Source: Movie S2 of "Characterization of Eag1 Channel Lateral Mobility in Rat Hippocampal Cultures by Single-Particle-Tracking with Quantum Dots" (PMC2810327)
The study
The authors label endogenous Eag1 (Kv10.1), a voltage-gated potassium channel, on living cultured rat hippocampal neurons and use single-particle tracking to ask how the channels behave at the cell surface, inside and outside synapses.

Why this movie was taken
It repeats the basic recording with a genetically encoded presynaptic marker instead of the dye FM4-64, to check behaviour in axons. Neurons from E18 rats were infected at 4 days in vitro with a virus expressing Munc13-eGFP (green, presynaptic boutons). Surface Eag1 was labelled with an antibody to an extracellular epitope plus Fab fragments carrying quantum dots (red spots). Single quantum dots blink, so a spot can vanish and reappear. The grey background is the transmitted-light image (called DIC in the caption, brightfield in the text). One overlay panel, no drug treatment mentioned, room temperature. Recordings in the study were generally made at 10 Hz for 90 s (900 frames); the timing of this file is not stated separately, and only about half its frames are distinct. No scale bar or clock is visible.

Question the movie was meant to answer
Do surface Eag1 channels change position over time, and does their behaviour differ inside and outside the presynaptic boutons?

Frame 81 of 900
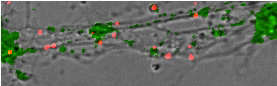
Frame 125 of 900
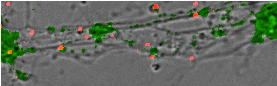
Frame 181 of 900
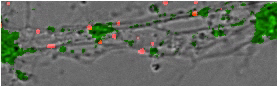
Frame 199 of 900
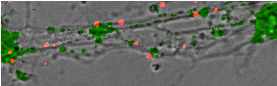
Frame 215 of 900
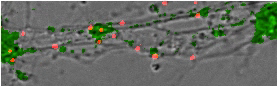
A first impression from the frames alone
A second position-locked spot outside Munc13, crossed repeatedly by a mobile channel. Seen: a small spot recurs at almost exactly the same point on the left neurite in frames 81, 103, 154, 199, 206, 239, 283, 308, 360, 539, 616 and 668. A brighter mobile spot appears on one side (81, 103, 199, 206, 239, 360), then the other (125, 154, 231), with the two merging in between (stretched at 180). The notes mention a fixed point here early on but do not follow it. Inference: this independently repeats the lower-neurite case, making a discrete, passable anchoring site outside boutons more likely than a single oddity. A stuck dot under the neurite, or several channels visiting the same site, would look similar.

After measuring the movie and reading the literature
A fixed, blinking label beside a moving channel
In one movie, one red dot stays at nearly the same point on a neurite for about 730 frames while a brighter moving dot passes it about eight times; it fits the roughly 30% of labels that the paper already counts as immobile, and nothing measured shows a special anchoring site there.

Two tests that the anchoring claim needs could not be done. There is no reliable off-cell area in this crop: the two fixed spots that look off-cell are cut by the top edge, one lies over texture, and mobile dots run over equally smooth grey elsewhere. And the overlay is clipped, so blinking steps cannot be counted.

What is seen is real. On the left neurite, at a point free of Munc13, one red spot (n = 1, one movie) comes back to the same place from frame 79 to 807, with a scatter under half a pixel and a displacement curve that flattens. In 49 frames a second spot is resolved beside it, 37 times left and 12 right, without shifting its centre. A brighter mobile spot changes side about eight times after the fixed one appears and three times before. It is gone from this stretch after about 413, so the late recurrences are the fixed spot alone.

Those late recurrences separate blinking from visitors. After frame 420 the site switches on 21 times, and in 21 of 21 no other spot lies within 9 pixels. A dark dot lighting up explains that; visible channels arriving do not. Before 420 the mobile spot is too often nearby for this test.

Some measurements go against a simple stuck dot. The site is dark in 16 of 17 clear views before frame 73 and lit in 11 of 11 just after, and it comes on as the mobile spot touches it. Dark runs from 73 to 420 never exceed 22 frames. The mean centre also creeps by about 0.9 pixel while the spot dims, when the steady lower-neurite spot moves 0.2 or less. Set against this, the mobile spot was within 5 pixels in 16 of 36 early frames, and four of 21 later dark runs reach 50 frames. Capture is possible but rests on one event.

For trapping by the site there is no evidence: the mobile spot does not slow nearby, but overlap hides the last 3 pixels. On the left it ranges over y 42 to 49, so it may pass beside the fixed spot.

The source paper counts about 30% of its labels as immobile and leaves them out; no figure, 1 to 5 or S1 and S2, shows this spot. A related receptor study also describes nearly immobile dots and non-specific binding. An immobile, blinking dot is the best reading. Whether it is a channel or debris is untested.

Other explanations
1. A membrane anchoring site outside boutons that captured a mobile Eag1 at frame 73: about 10%. For: position on a neurite, onset at contact, 1 of 17 versus 11 of 11 lit clear views before and after. Against: a single occupant; the mobile spot neither stops nor slows resolvably; mobile intensity does not halve at 73 (2769 before, 2644 after), so a split doublet is unsupported, though the display is saturated.
2. Several channels visiting one site in turn: about 3%. For: long dark gaps and a 0.9 px creep. Against: 21 of 21 late switch-ons without another spot within 9 px. Before 420 the test is not informative: 18 of 23 switch-ons had the mobile spot close by.
3. Unrelated passages of mobile channels: <1%. Against: 49 frames with both resolved and a check.
4. Display or compression artefact, or frozen overlay: <1%. It blinks, and its jitter is not shared with other fixed spots.

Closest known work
PMC2810327 (source, opened): about 30% immobile QD-Eag1. Same: a fixed blinking dot. Left as new: only its place outside Munc13 and its coexistence with one mobile dot, n = 1.
PMC2901346 (opened, passages): QD-tracked α7-nAChR in rat hippocampal interneurons, with nearly immobile QDs, confinement in extrasynaptic clusters, and a warning about non-specific QD binding. Same: immobile and mobile QDs outside synapses. Differs: receptor, dendrites, receptor-rich clusters seen independently. This is the nearest paper outside the source.
PMC10278981 (opened, passages): commentary on SK channel QD tracking; general link to the cytoskeleton only.
PMC6086833 (search abstract only): nAChR millisecond sojourns in nanodomains.
PMC6497228 (search abstract only): model of actin rings limiting axonal diffusion.

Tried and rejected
Off-cell control, the test the reader named: could not be decided, and I withdraw my earlier statement that stuck dots sit on bare glass. The two candidates, (8.5, 2.3) and (195.4, 2.2), are cut by the top edge; the first lies over texture (blue-channel SD 10.6 against 3.8 on smooth background) and the second window includes the neurite. Mobile dots also run over smooth grey near (140, 12), so smooth grey may carry unseen membrane. The cell-versus-glass counts from a hand-drawn outline are therefore not used. Drift: no shared residuals. Slowing near the site: none, but within about 3 px the spots merge, so trapping at the point itself is untested. Doublet splitting at 73: not seen. Step counting and radius against raw localisation error: impossible in a clipped overlay with 2x2 chroma blocks. Pixel size is not given. Even frames were not decoded.

